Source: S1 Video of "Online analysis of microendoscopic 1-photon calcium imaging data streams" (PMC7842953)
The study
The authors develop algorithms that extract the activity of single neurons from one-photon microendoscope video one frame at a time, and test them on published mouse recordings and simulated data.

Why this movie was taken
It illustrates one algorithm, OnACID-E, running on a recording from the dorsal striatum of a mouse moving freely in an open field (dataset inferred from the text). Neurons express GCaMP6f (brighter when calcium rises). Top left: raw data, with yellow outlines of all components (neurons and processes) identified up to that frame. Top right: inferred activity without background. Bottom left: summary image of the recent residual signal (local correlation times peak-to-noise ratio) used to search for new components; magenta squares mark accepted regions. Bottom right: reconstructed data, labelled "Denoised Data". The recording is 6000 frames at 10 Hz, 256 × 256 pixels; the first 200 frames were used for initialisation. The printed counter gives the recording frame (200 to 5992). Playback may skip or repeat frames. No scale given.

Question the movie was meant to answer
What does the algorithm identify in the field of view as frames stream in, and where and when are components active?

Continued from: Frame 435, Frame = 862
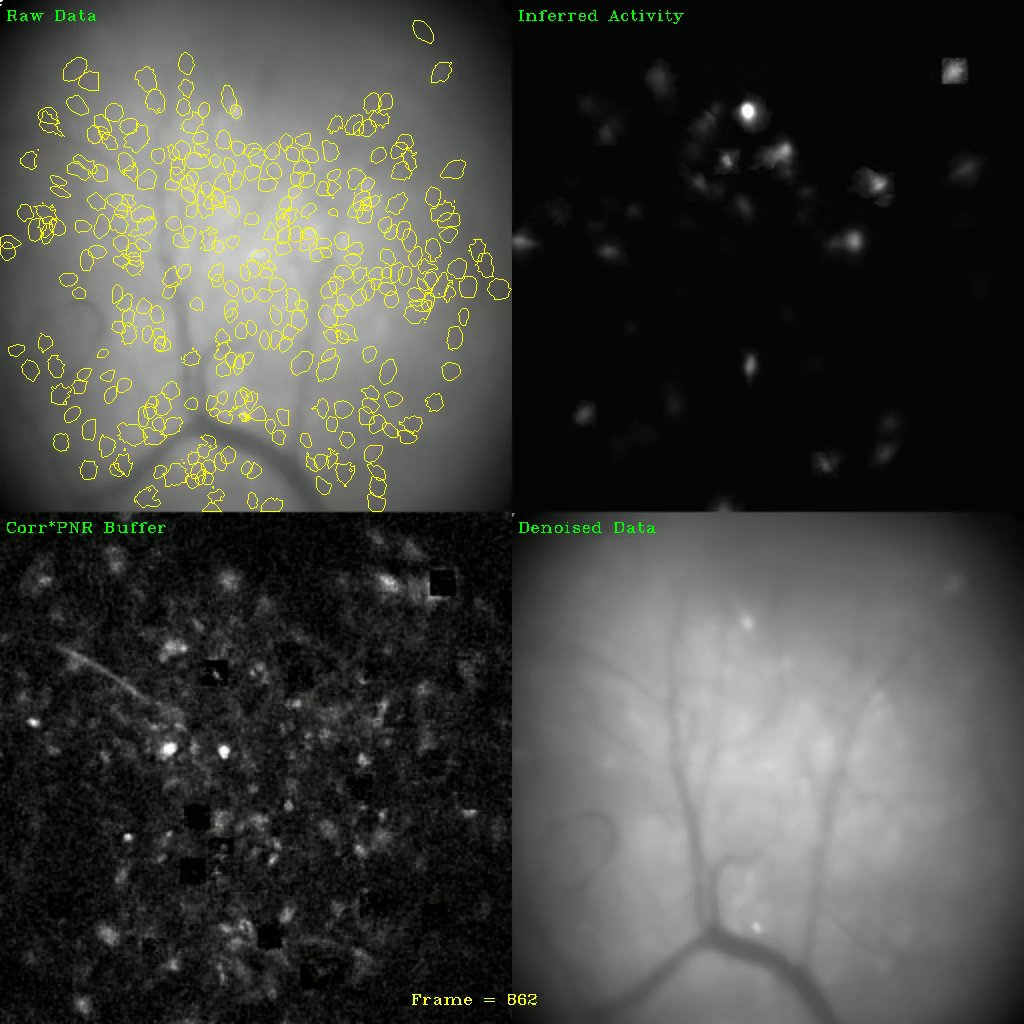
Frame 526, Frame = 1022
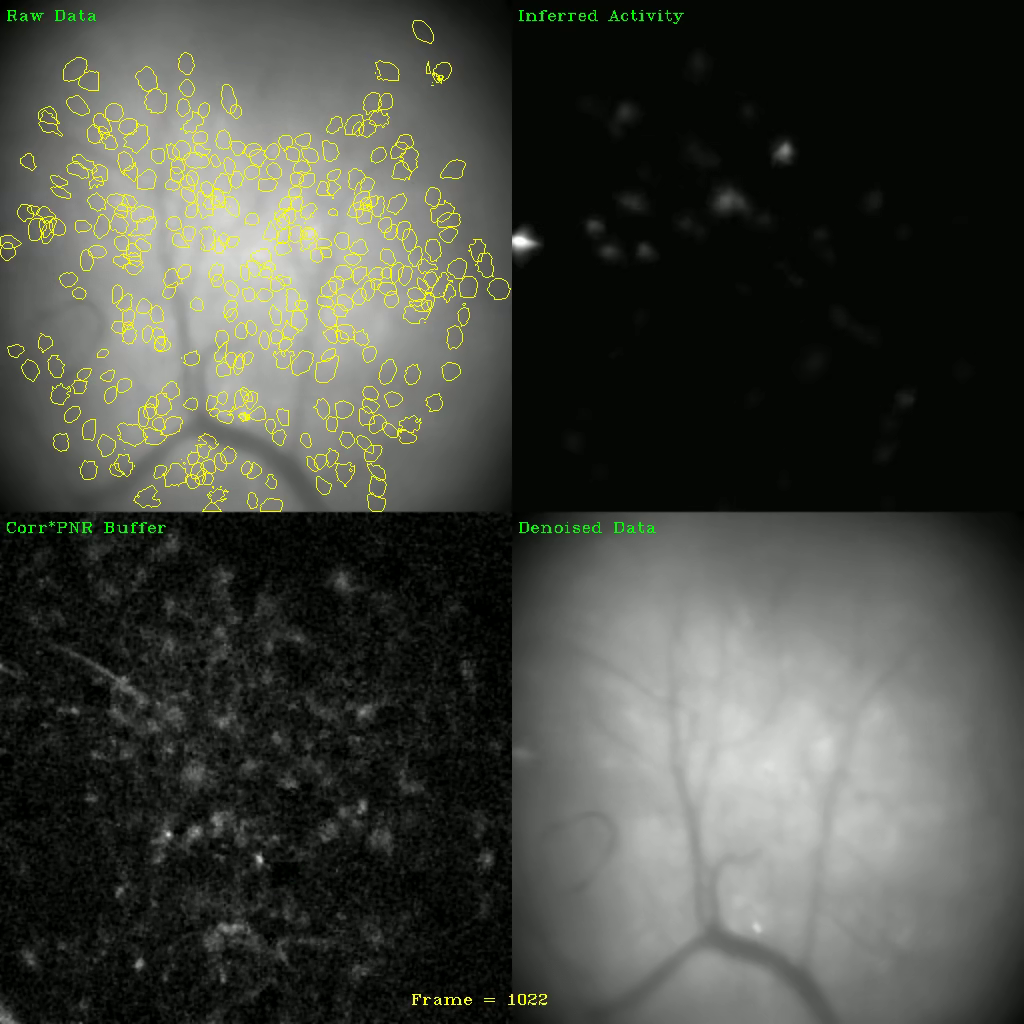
The lead in striatal activity passes from the upper cells to the lower field and then to the left margin. The upper cell that led at 862 has dimmed by 876; the bright upper cell at about 888 is its neighbour, which fires briefly and is gone by about 908, when a cell beside the right vessel leads many lower cells. After weaker activity near 958, a right-sided group is active at 988. The left-margin cell, seen bursting earlier at 454, 531 and 588, is lit at every sampled moment from about 896 and is the brightest or nearly so from 976 to 1022. It rises and falls repeatedly, so it probably fired a train of bursts.

The two brightest residual spots lose their signal in different ways by 926. The one right of the left vessel is emptied and gains outlines, so it was captured. The one beside the vessel fades unmarked, about 11 s after it appeared, so its event probably left the summary window. The bright patch next to the square upper-right component is captured by 876. Further fits crowd the square one, which fades while its outline fragments, weakening a single-soma reading.

The diffuse glow at 1022 is slightly above that at 862 despite fewer bright cells, so my neuropil explanation is less secure; blood volume or movement may matter too.

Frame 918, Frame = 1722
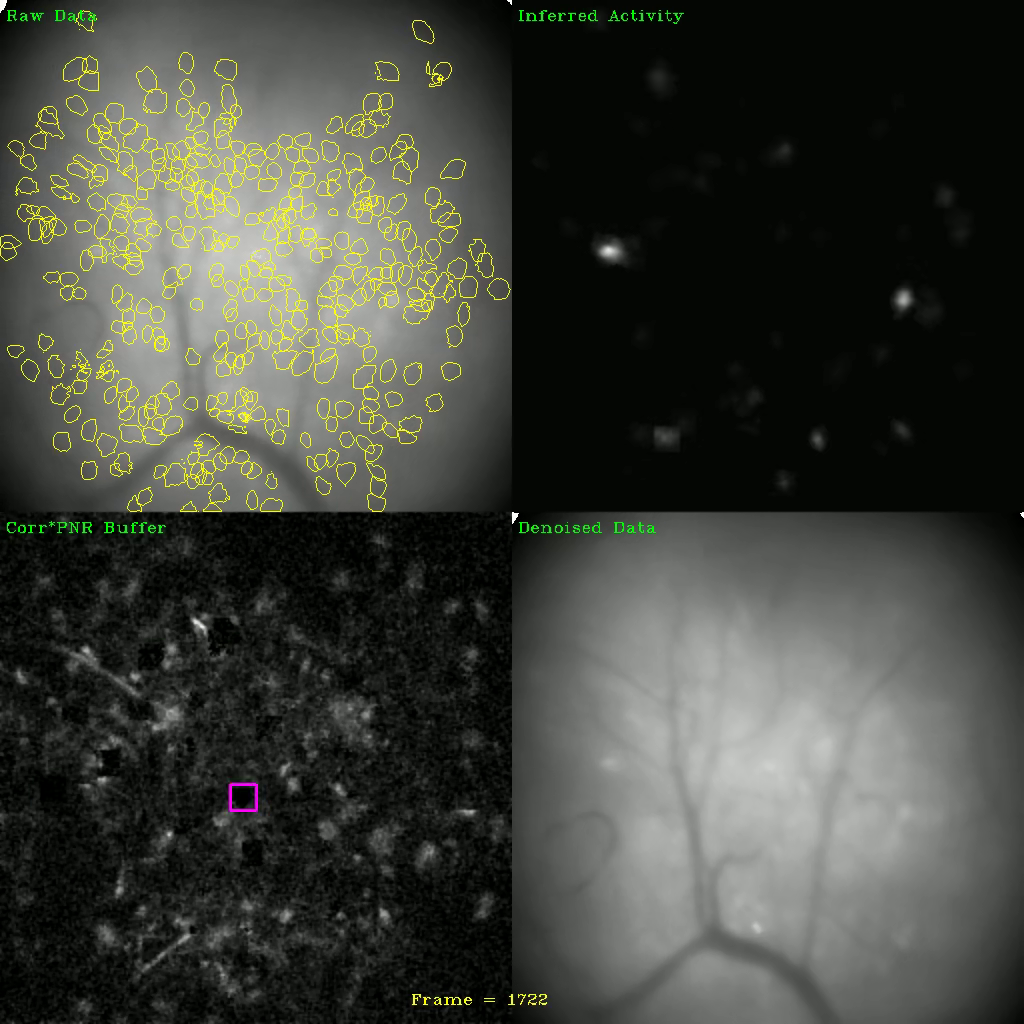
Striatal firing still alternates between strong local bursts and near-lulls over these 70 s, and it reuses known cells. A right-side cell leads at about 1126, a lower-left cell at 1370 and an upper group at about 1498, with mostly weak activity at 1250 and 1614. By 1722 a cell left of the left vessel dominates, with another on the right. One upper cell bursts near 1034, 1102, 1404 and 1650 and is fully dark between several of these moments, so it clearly fired afresh. A nearby upper-central component behaves differently: it never goes dark in the interval, so it either fires very often or keeps a baseline that was not removed.

Strong firing also tests the fitted shapes. The lower-left burst leaves a bright residual rim that lasts past 1428, and outlines there become fragmented, suggesting a poor fit, overlapping cells or slight movement rather than several new neurons. New outlines still appear, though more slowly than in the first 80 s.

At 1722 a second residual streak lies along the left limb of the trunk, strengthening the vascular or movement reading of such lines. The diffuse glow dips at 1722 but has recovered by 1742, so this is a fluctuation of seconds, from neuropil activity or blood volume, and not bleaching.

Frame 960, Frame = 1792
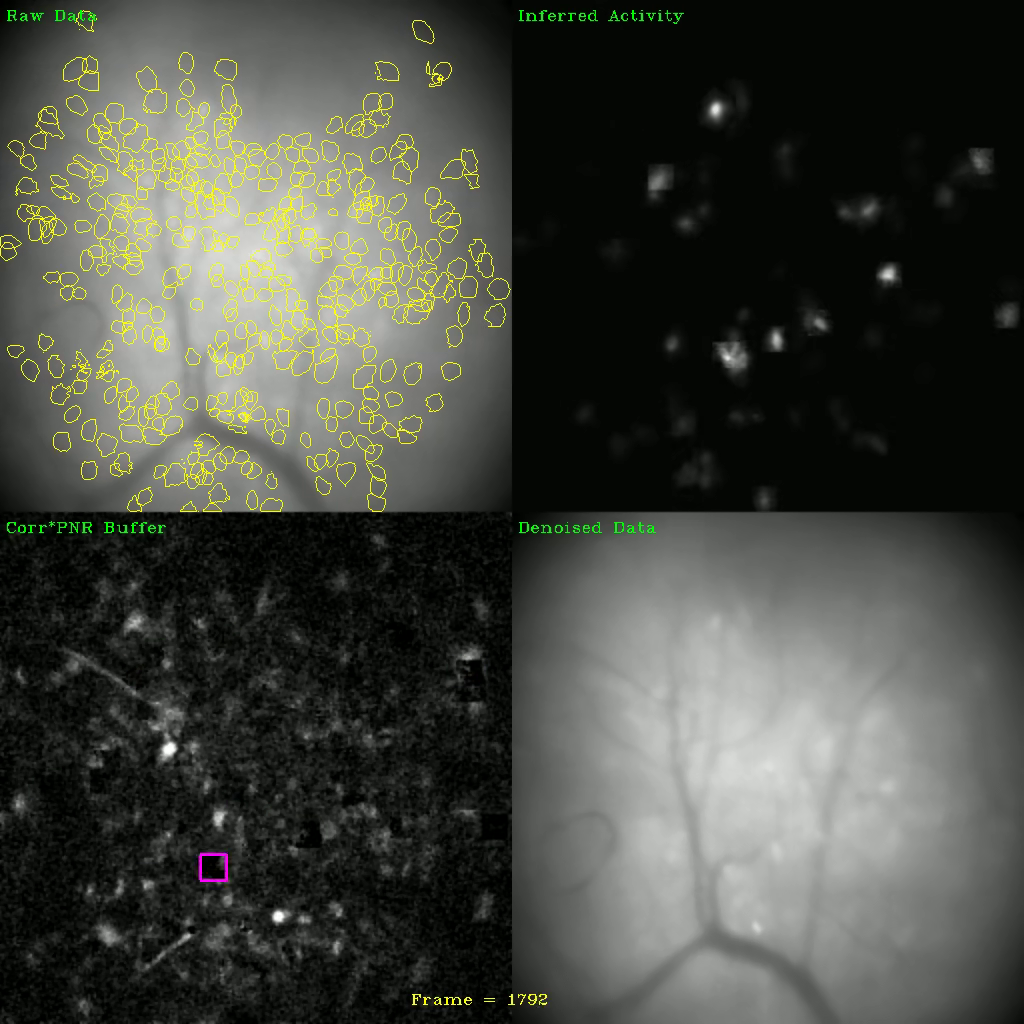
Striatal activity hands over quickly between single cells and then spreads to many over these 7 s. The leading pair dims within about a second. A cell near the left vessel leads at 1732, a far-right one at 1742, a left-vessel one again at 1754 and a central one at 1772. After weaker activity at 1784, roughly ten cells are strongly active by 1792, most of them in the centre and upper field, perhaps driven by shared input. One central cell is lit in every sampled moment from 1754 to 1792, too long for one GCaMP6f transient, so it probably fired repeatedly.

Several active components are square-edged, including one in the region accepted at 1792 and others toward the right margin. They are freshly fitted, so their brightness and shape are provisional.

The bright residual beside the left vessel appears with the 1754 burst there and persists unassigned. It probably marks an imperfect fit or an overlapping neighbour. Another compact spot above the trunk flares by 1792, possibly an unfound neuron. Both vessel-like streaks remain without becoming components.

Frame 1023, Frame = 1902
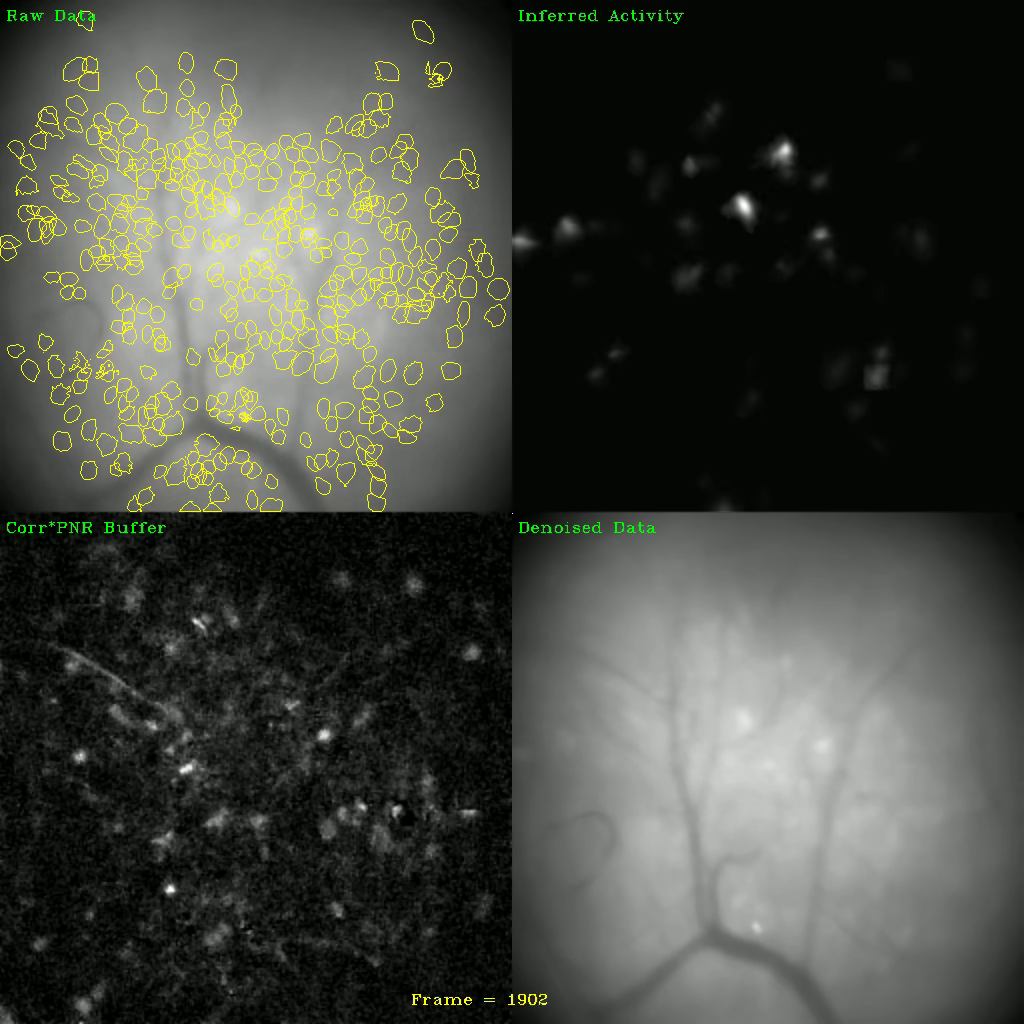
Striatal activity drops from many active cells to a lull, then returns as single strong bursts. The upper cell bright at 1792 fades while its close neighbour takes the lead at 1812 and 1822; by 1834 the neighbour has faded and the first cell fires again. This exchange suggests two neurons side by side rather than one firing throughout. By 1845 a tight right-sided group leads with several central cells, and at 1866 only faint components remain around one of its members. That member lies in the region accepted at 1845, so its firing probably exposed it.

At 1890 a cell beside the right vessel dominates, with a thin tail like a proximal dendrite, though crosstalk could shape it. It is much dimmer by 1902, as expected of GCaMP6f decay after a short burst. Two upper-central cells now lead, and a left-margin cell, perhaps the one that led at 1022, brightens again.

The residual spot above the trunk lasts to about 1890 and then goes without being emptied, so its event probably left the summary window unassigned. The trunk streak also disappears, while the upper-left one persists along its vessel.

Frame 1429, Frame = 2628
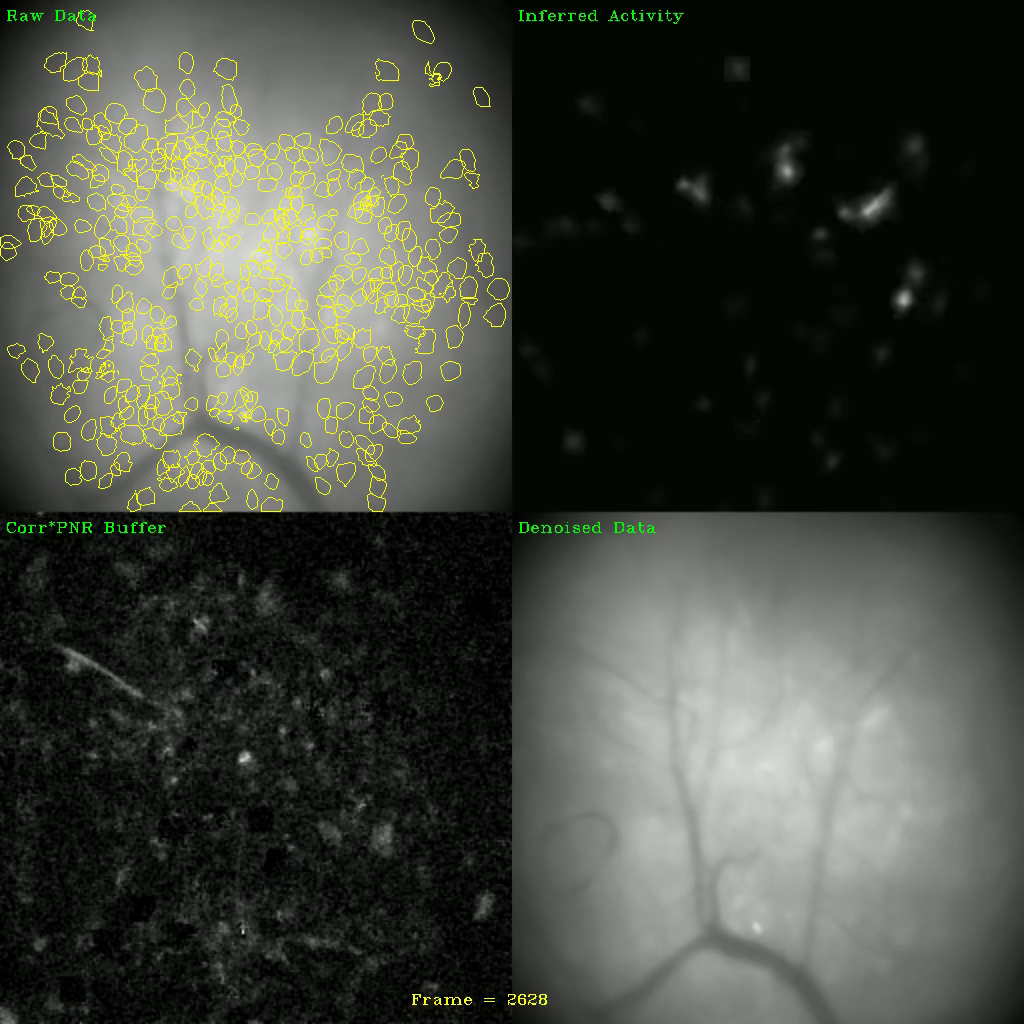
Over these 73 s, striatal firing keeps shifting between a few cells and wider groups. Near 1938 the whole field flashes, with the diffuse glow about 17% brighter than a second earlier and back down within about 2 s. Resolved cells rise only modestly then, so the flash is mostly out-of-focus: a burst of neuropil activity, or a blood-volume, illumination or axial-movement change, could each produce it.

The cell beside the right vessel that had dimmed by 1902 dominates again at 2032, so it probably burst afresh. Its tail reappears, but each component keeps a similar fitted shape, so this does not independently show a dendrite. At 2276 recruitment is the broadest yet, with more than twenty strong components in the upper, central and lower field. A far-right cell leads at 2395, and by 2514 scattered upper and lower cells share the activity. At 2628 an elongated group beside the right vessel leads; crowded outlines there suggest overlapping neighbours or one cell split between components.

New outlines collect left of the left vessel and above the trunk, and emptied squares mark recent pickups. The residual is weak at 2268 and 2628 but stronger between them, so it follows recent unexplained events rather than simply declining as cells are found. A compact central spot remains unassigned.

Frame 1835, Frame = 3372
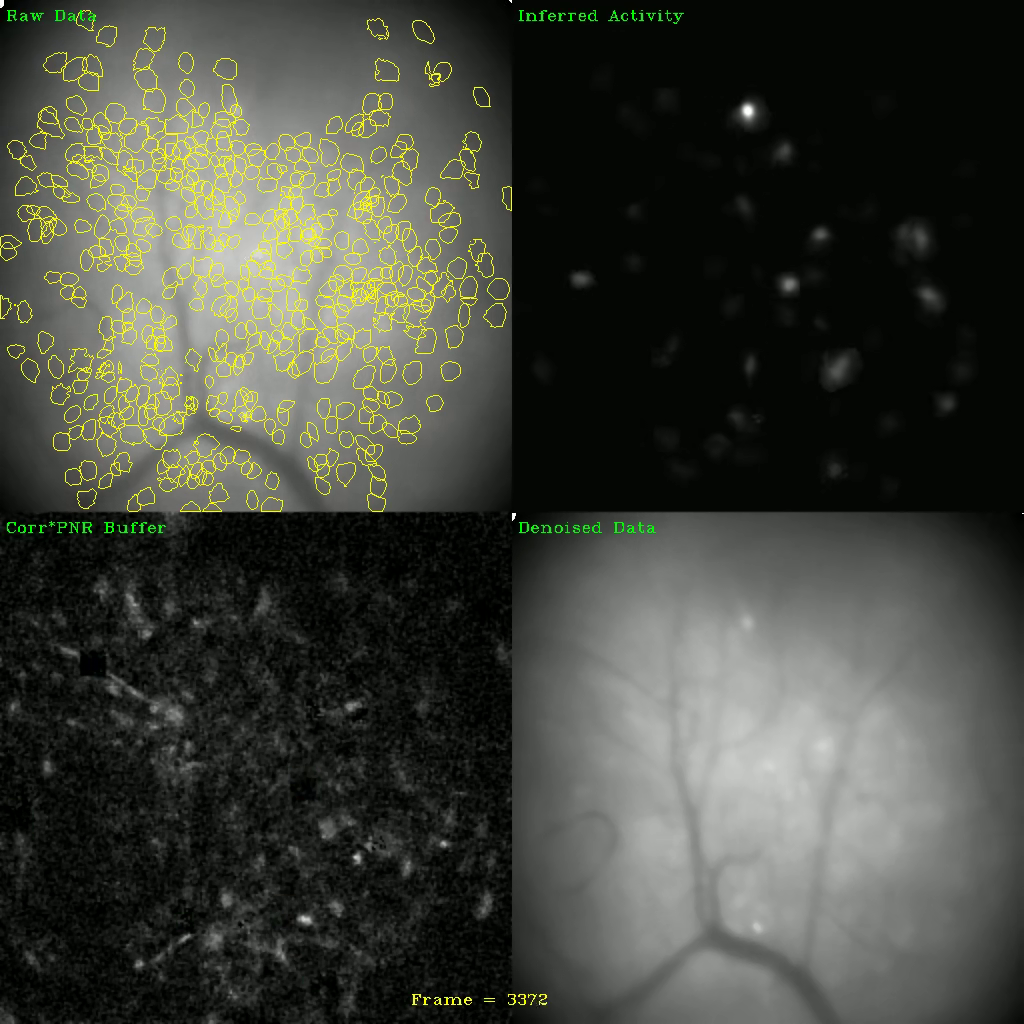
Over these 74 s the striatal network keeps alternating between a few strong bursts and near-lulls. A left-margin cell and a central one lead at 2752, and activity is weak by 2988, when the left-margin cell is almost dark. Cells left of the left vessel fire strongly at 3112, and after another weak moment at 3240, one upper cell dominates at 3372, strongly enough to show in the reconstruction. The upper-central component is lit at every sampled moment, lulls included, with brighter peaks on top. It therefore does not show separate bursts as the left-margin cell does; it may fire almost continually, or carry a baseline that was not removed.

New components appear mainly toward the margins, including one in the region accepted at 2866 near the upper edge. Two adjacent spots above the trunk flare together at 2988, then one at 3240 and the other at 3372, suggesting separate sources, perhaps unfound or poorly fitted neurons.

A residual line also follows the left vessel at 3240, strengthening the vascular or movement reading of such streaks. At 3372 an emptied square interrupts the upper-left streak, so a component was probably taken there, either a neuron beside the vessel or a vascular false positive.

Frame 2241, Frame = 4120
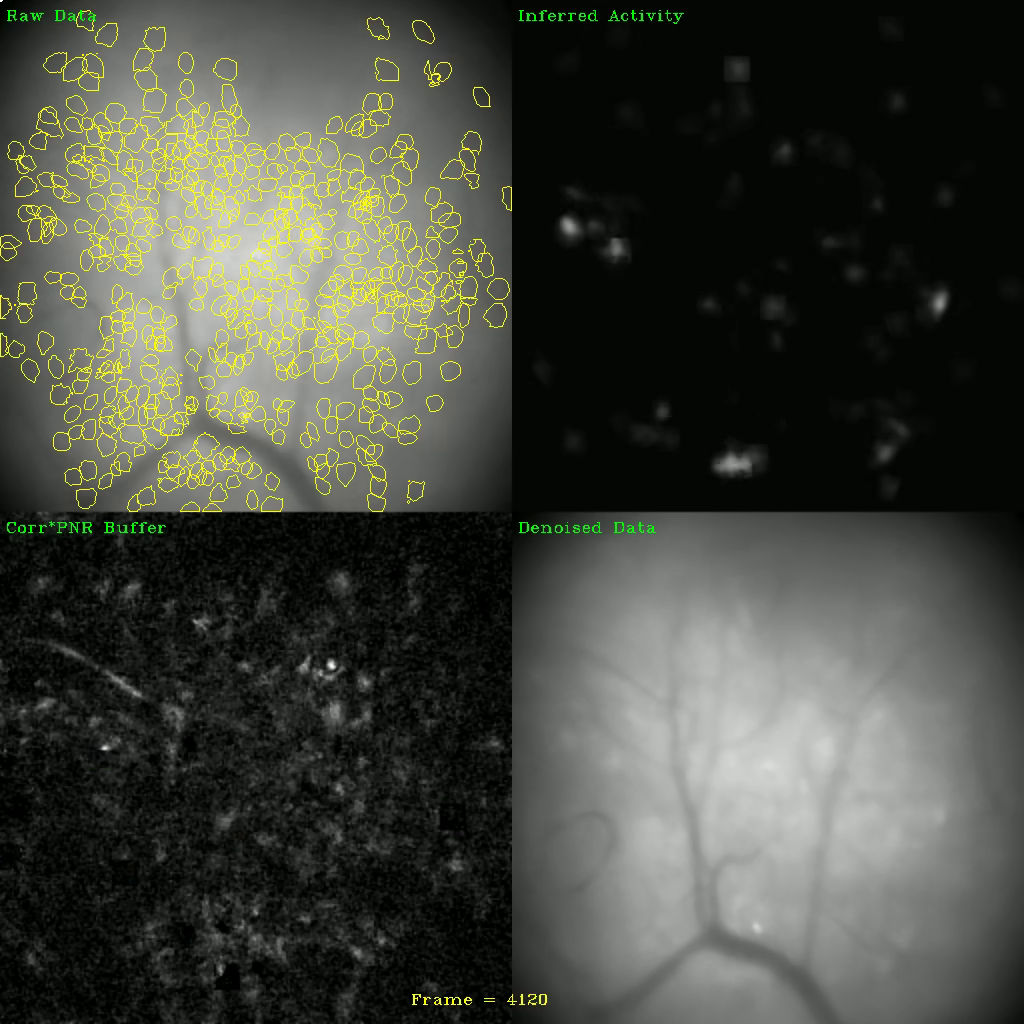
Over these 75 s the striatal network shifts between single strong cells, weak activity and broad recruitment. The upper cell that led at 3372 is no longer bright at 3500, but at about 3550 many cells fire across the field, led by one at lower left. Few stand out at 3618 and 3756. At 4000 a chain of neighbours in the upper centre is co-active, and near 4110 about twenty components are strong at once. A second later, at 4120, most have faded and the lead has moved to a lower-edge group, whose area was also bright at 3882, a pair at the left margin and a cell near the right margin. Shared input could recruit such neighbours, but scattered light or overlapping fits could enlarge the groups.

The upper-central component is again detectable at every sampled moment, so very frequent firing, or a baseline not fully removed, remains more plausible than isolated bursts.

Regions accepted at 3756 (left margin) and 3882 (lower right) now carry outlines. The upper-left streak is continuous again along its vessel after the square cleared at 3372, favouring vascular signal or movement over a single captured neuron. The steady point above the trunk again lacks clear activity.

